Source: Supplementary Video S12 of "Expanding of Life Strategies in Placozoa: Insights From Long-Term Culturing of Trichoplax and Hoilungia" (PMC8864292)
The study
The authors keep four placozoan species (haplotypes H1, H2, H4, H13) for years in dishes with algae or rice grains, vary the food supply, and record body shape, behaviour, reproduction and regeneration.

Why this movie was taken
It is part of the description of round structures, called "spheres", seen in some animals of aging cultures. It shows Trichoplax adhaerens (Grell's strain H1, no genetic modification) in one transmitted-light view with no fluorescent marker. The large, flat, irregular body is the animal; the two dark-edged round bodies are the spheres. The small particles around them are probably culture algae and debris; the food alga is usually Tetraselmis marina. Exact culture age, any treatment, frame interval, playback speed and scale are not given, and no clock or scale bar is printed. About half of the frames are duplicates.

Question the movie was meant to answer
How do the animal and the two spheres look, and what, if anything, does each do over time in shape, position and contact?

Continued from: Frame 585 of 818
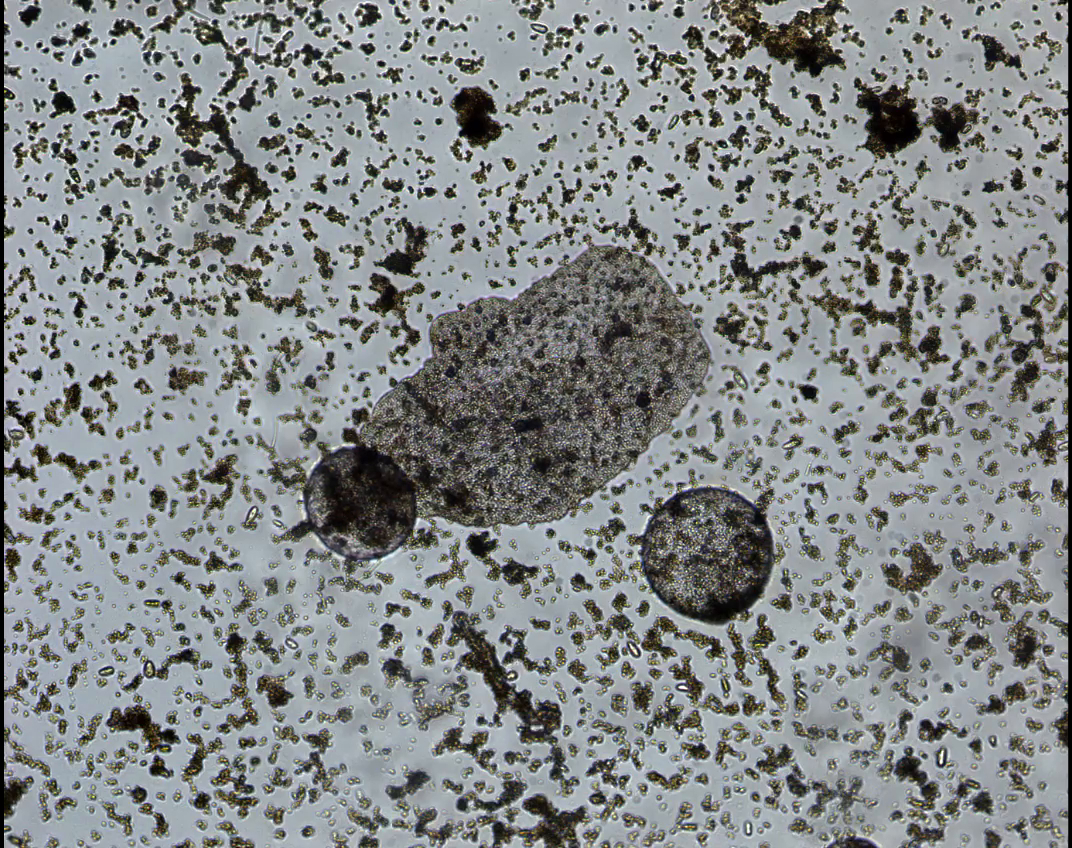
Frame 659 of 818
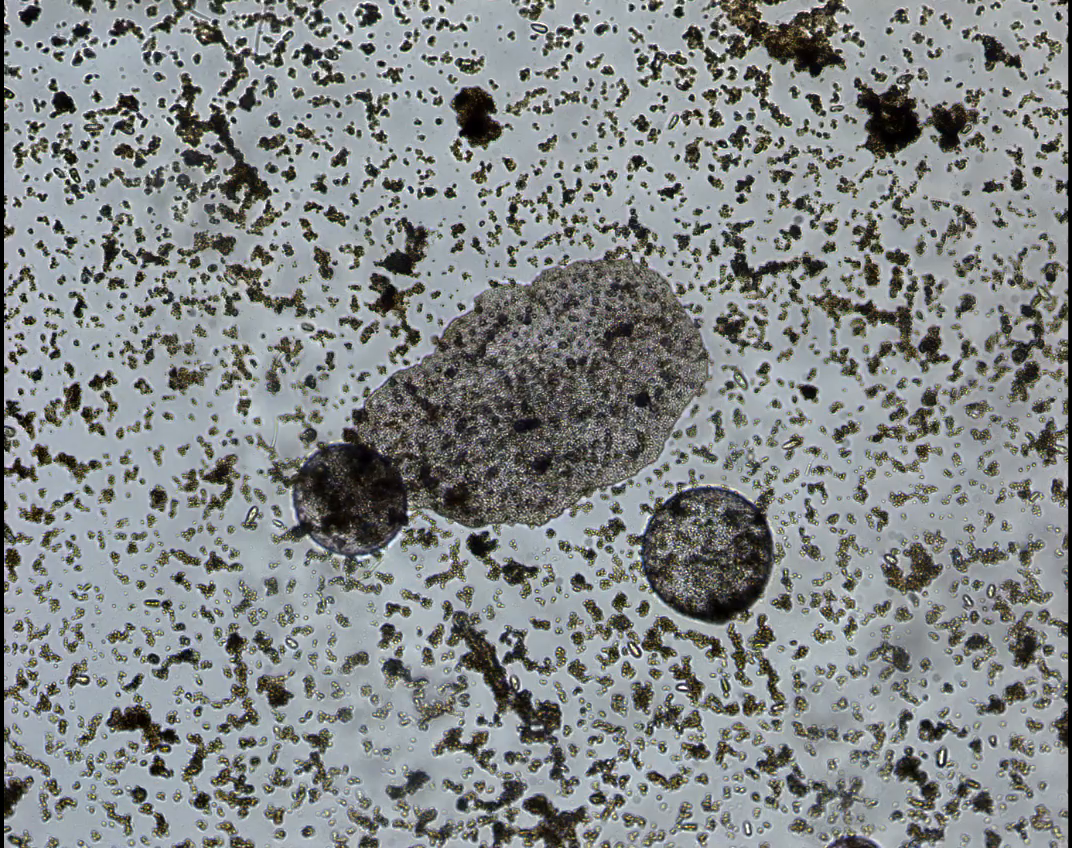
The animal becomes more evenly oval while its tissue circulates strongly. Its far upper shoulder draws back, the small lobe retracts and the notch beside it fills, while the margin next to the sphere creeps outward. Inside, central and upper tissue slides toward the far end by about a sixth of the touching sphere's diameter, far-end tissue moves toward the lower flank, and lower-flank tissue moves toward the touching sphere. This loop means the disc is turning or churning over its fixed clumps more than travelling, probably through regionally different ciliary traction with local epithelial contraction. The lobe is now almost gone, so it too was temporary and not a bud.

The touching sphere edges outward by about a tenth of its diameter, most clearly late in the interval, and reaches a fixed debris clump on its outer side, while another fixed clump it had covered begins to emerge at its lower rim near the animal. Its fine grain moves outward about as far as the sphere does, so this interval cannot separate turning from sliding. Movement alongside the advancing margin brings pushing back into consideration, but self-propulsion or a tissue link remains possible because contact persists. The free sphere stays essentially still, and both spheres remain round.

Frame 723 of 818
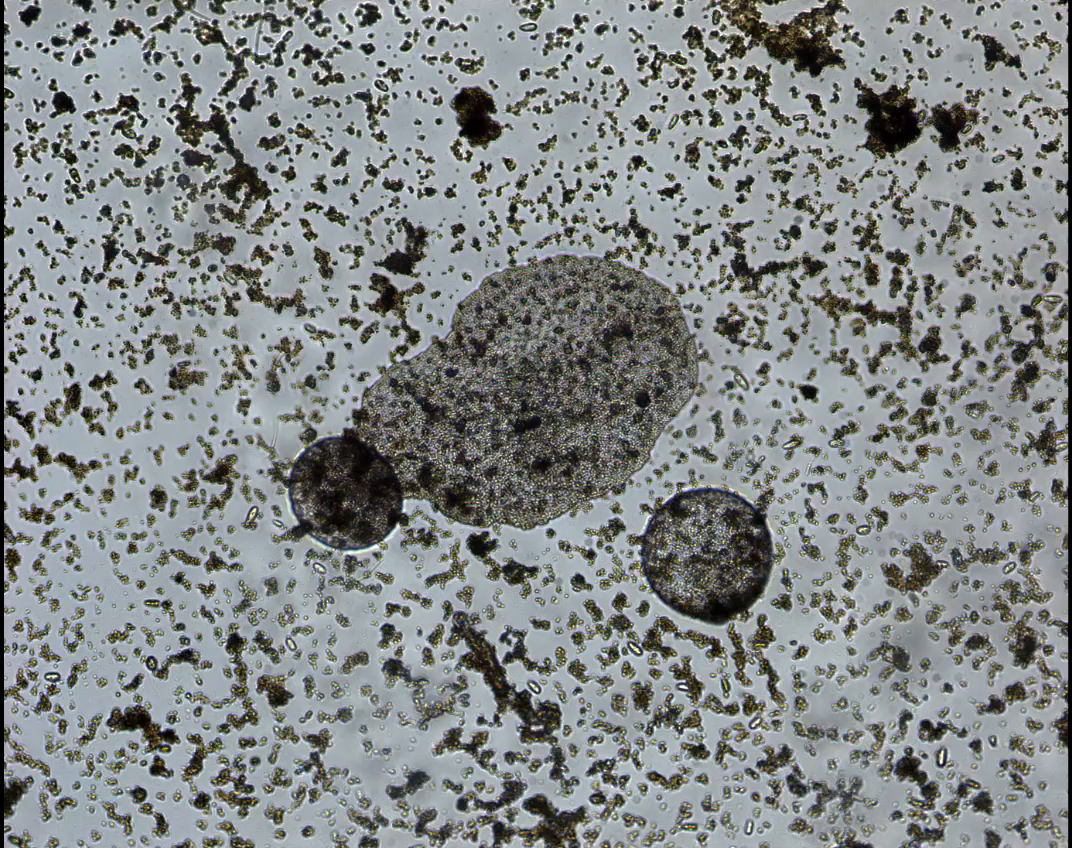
The animal has turned from an oval into a pear shape, so the evenly rounded form was only a pause in its reshaping. The upper flank bulges out gradually over algae that had lain along its margin, while the indentation between this bulge and the touching sphere deepens. The far end and the adjoining lower flank draw in. Tissue near the sphere, in the centre and along the upper flank all slides toward the bulge over clumps that stay fixed, while far-end tissue moves the other way. The bulge is therefore fed by flowing tissue, probably through ciliary traction together with local epithelial contraction.

The touching sphere slides up along the animal's edge and slightly outward, in the same direction as the neighbouring tissue, and uncovers a fixed clump at its lower rim. The margin beside it scarcely advances, so simple pushing explains this less well than being dragged or rolled along by the moving edge, though its own cilia or a tissue link remain possible. The pair stays in contact.

A rounded body at the field's edge, perhaps the earlier third one, moves out of view while the free sphere remains in place, again arguing against a common current.

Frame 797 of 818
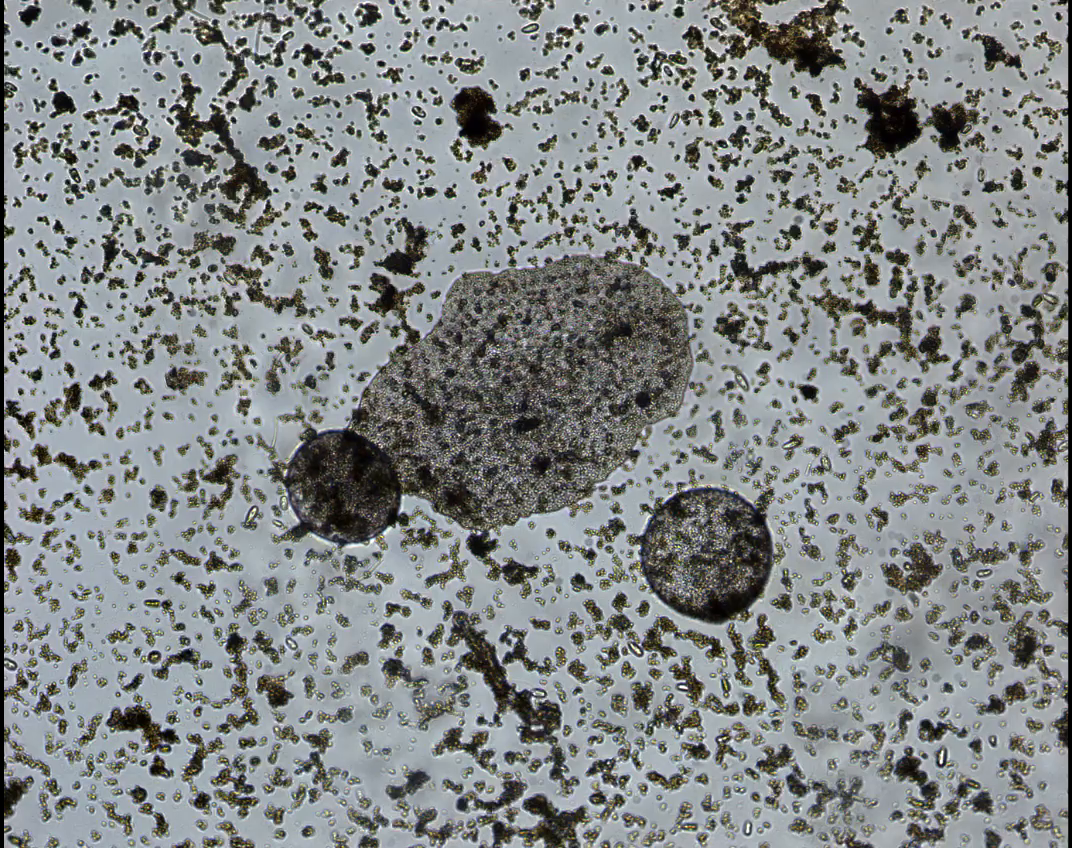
The animal is pushing its upper flank further outward while pulling in the opposite side. The bulge grows gradually into a blunt corner over more of the neighbouring algae, and the margin above it flattens. Meanwhile the far end and the lower flank facing the free sphere retreat, leaving a small step in the edge. Central tissue and the tissue near the touching sphere slide toward that sphere and the upper flank by about a sixth of a sphere diameter, over large clumps that still hold their places. The interior has therefore reversed again, probably through a shift in ciliary traction combined with local epithelial contraction.

The touching sphere creeps a little further up and outward along the margin, with its fine grain moving the same way slightly faster, as expected for slow rolling or dragging by the moving edge. The adjoining edge moves out only slightly and keeps contact.

The free sphere stays in place with its pattern unchanged. Near the movie's end, both spheres remain round and closed, and neither has opened or flattened. Because the animal never pulled away, the movie so far cannot tell whether the first sphere is attached or merely touching.

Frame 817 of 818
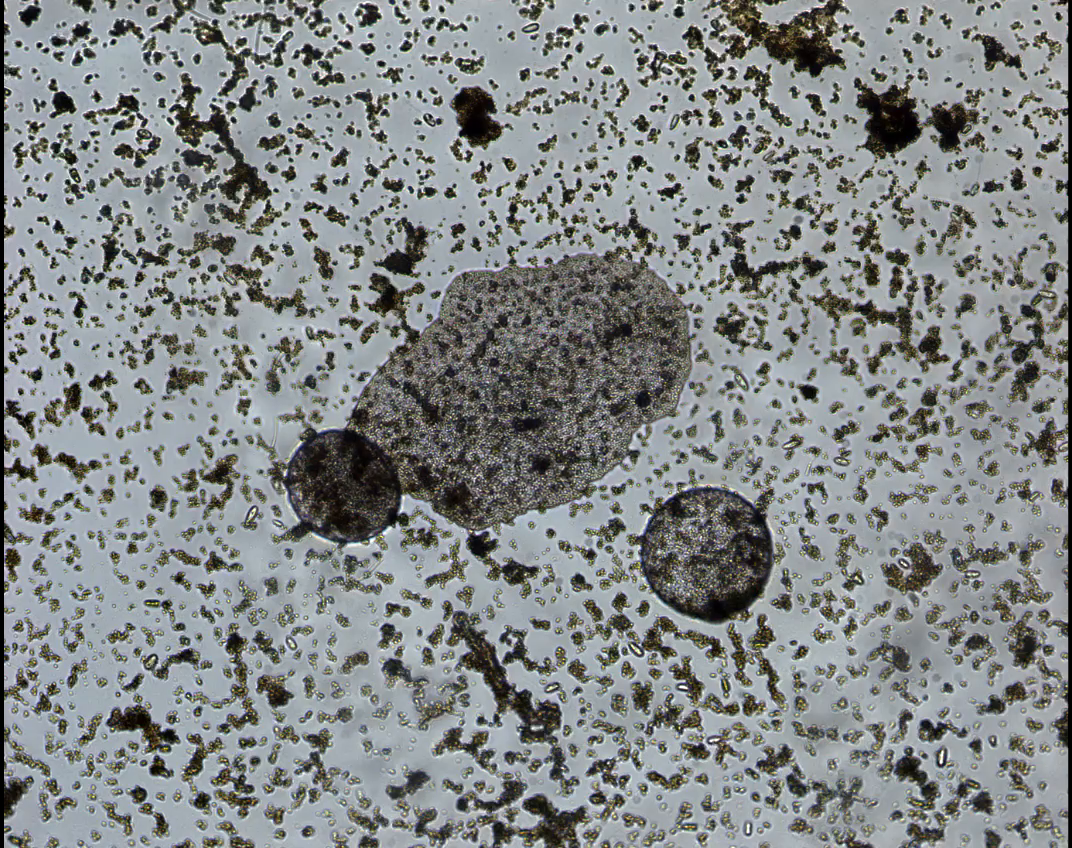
The animal makes only small changes to its edge as the movie closes, continuing the same reshaping without gliding away. The blunt corner on its upper flank softens into a rounded shoulder and spreads slightly outward, while the shoulder toward the far end flattens and draws in a little beside the algae. The flank facing the free sphere also retreats very slightly. Local contraction and relaxation of the epithelia, with weak ciliary traction, still explain this best. The large clumps beneath the disc hold their places.

The touching sphere stays essentially in place and in contact, with at most a slight change in its dark patches, so this interval adds little evidence for rolling. The free sphere does not visibly change. Both end round and closed, with no opening, flattening or fusion seen. The movie therefore shows a flat animal that keeps reshaping beside spheres that hold their form, but whether the touching sphere is attached, and what moves it, remain unresolved.

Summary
*Trichoplax* is a muscle-less disc. In other work, cilia of its lower epithelium provide traction, contractile epithelia change its outline, and secretory cells digest algae beneath it. None of these cells is resolved here, so the mechanisms are inferred.

From frames 1 to 205 the animal stretched and began shifting toward the touching sphere, and by frame 333 its far end had drawn in. Its fine tissue grain slid over fixed clumps, so this was slow gliding. By frame 421 the central tissue had reversed while the lower flank kept moving, a partly circular flow that returned between 505 and 659. The outline narrowed and lengthened around 505, refilled by 585, was nearly oval at 659, then bulged on its upper flank through 817. The body's net shift was only about an eighth of its length.

The touching sphere ended nearly half its diameter from its start, with one quick sideways step between frames 361 and 377. The free sphere moved about a sixth of its diameter, mostly before frame 421. Both stayed round. A third rounded body left the field by frame 137; one reappeared near the same place by 421 and was leaving again by 723. Frame interval is unknown, so rates cannot be given.

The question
The movie answers this partly. Appearance is clear: the animal is a flat, lobed, changing disc, whereas both spheres are smooth, round and closed in every frame shown. They are translucent enough for fixed algal clumps to show through, so their dark patches are a poor guide to rotation. Behaviour is fairly clear: the animal creeps, reshapes and circulates its tissue (205, 421, 659, 817), and one sphere moves outward, then along the margin, probably turning (333, 421, 659, 817), while the other nearly stops after 505. Contact is only described: the first sphere remains against the animal throughout, and the second never touches it. Because the animal never pulls away, attachment, budding and simple touching cannot be separated. Sphere origin, inner structure and fate are not shown.

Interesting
1. The touching sphere's fine grain travelled roughly 1.7 times as far as its outline, in a broadly similar outward direction, as the upper wall of a turning ball would. When it moved along the margin, the neighbouring tissue moved the same way (421, 723). Dragging by the animal's edge, a flexible tissue link, or its own cilia could drive this. I am fairly confident of the motion, but not of the cause. Gently separating the pair, tracking surface beads and imaging cilia at high speed would test it.

2. The animal's interior tissue reversed and circulated over clumps that did not move. This may be rotation in place, or the churning described in other work during feeding pauses (PMC4558020). I am confident of the relative motion, but feeding is a guess: no algal lysis is visible. Fluorescent algae beneath the disc could show whether tissue flow follows lysis, compared with animals on bare substrate.

3. The animal formed notches, a lobe and a narrowed middle that later relaxed, while neither sphere visibly changed its outline. Sphere tissue may be under steadier tension or inflated by internal fluid; in another recording from this study, spheres look thin-walled and clear. The contrast is clear, but its cause is speculative. Optical sections, micropuncture and contractility inhibitors could separate these possibilities.

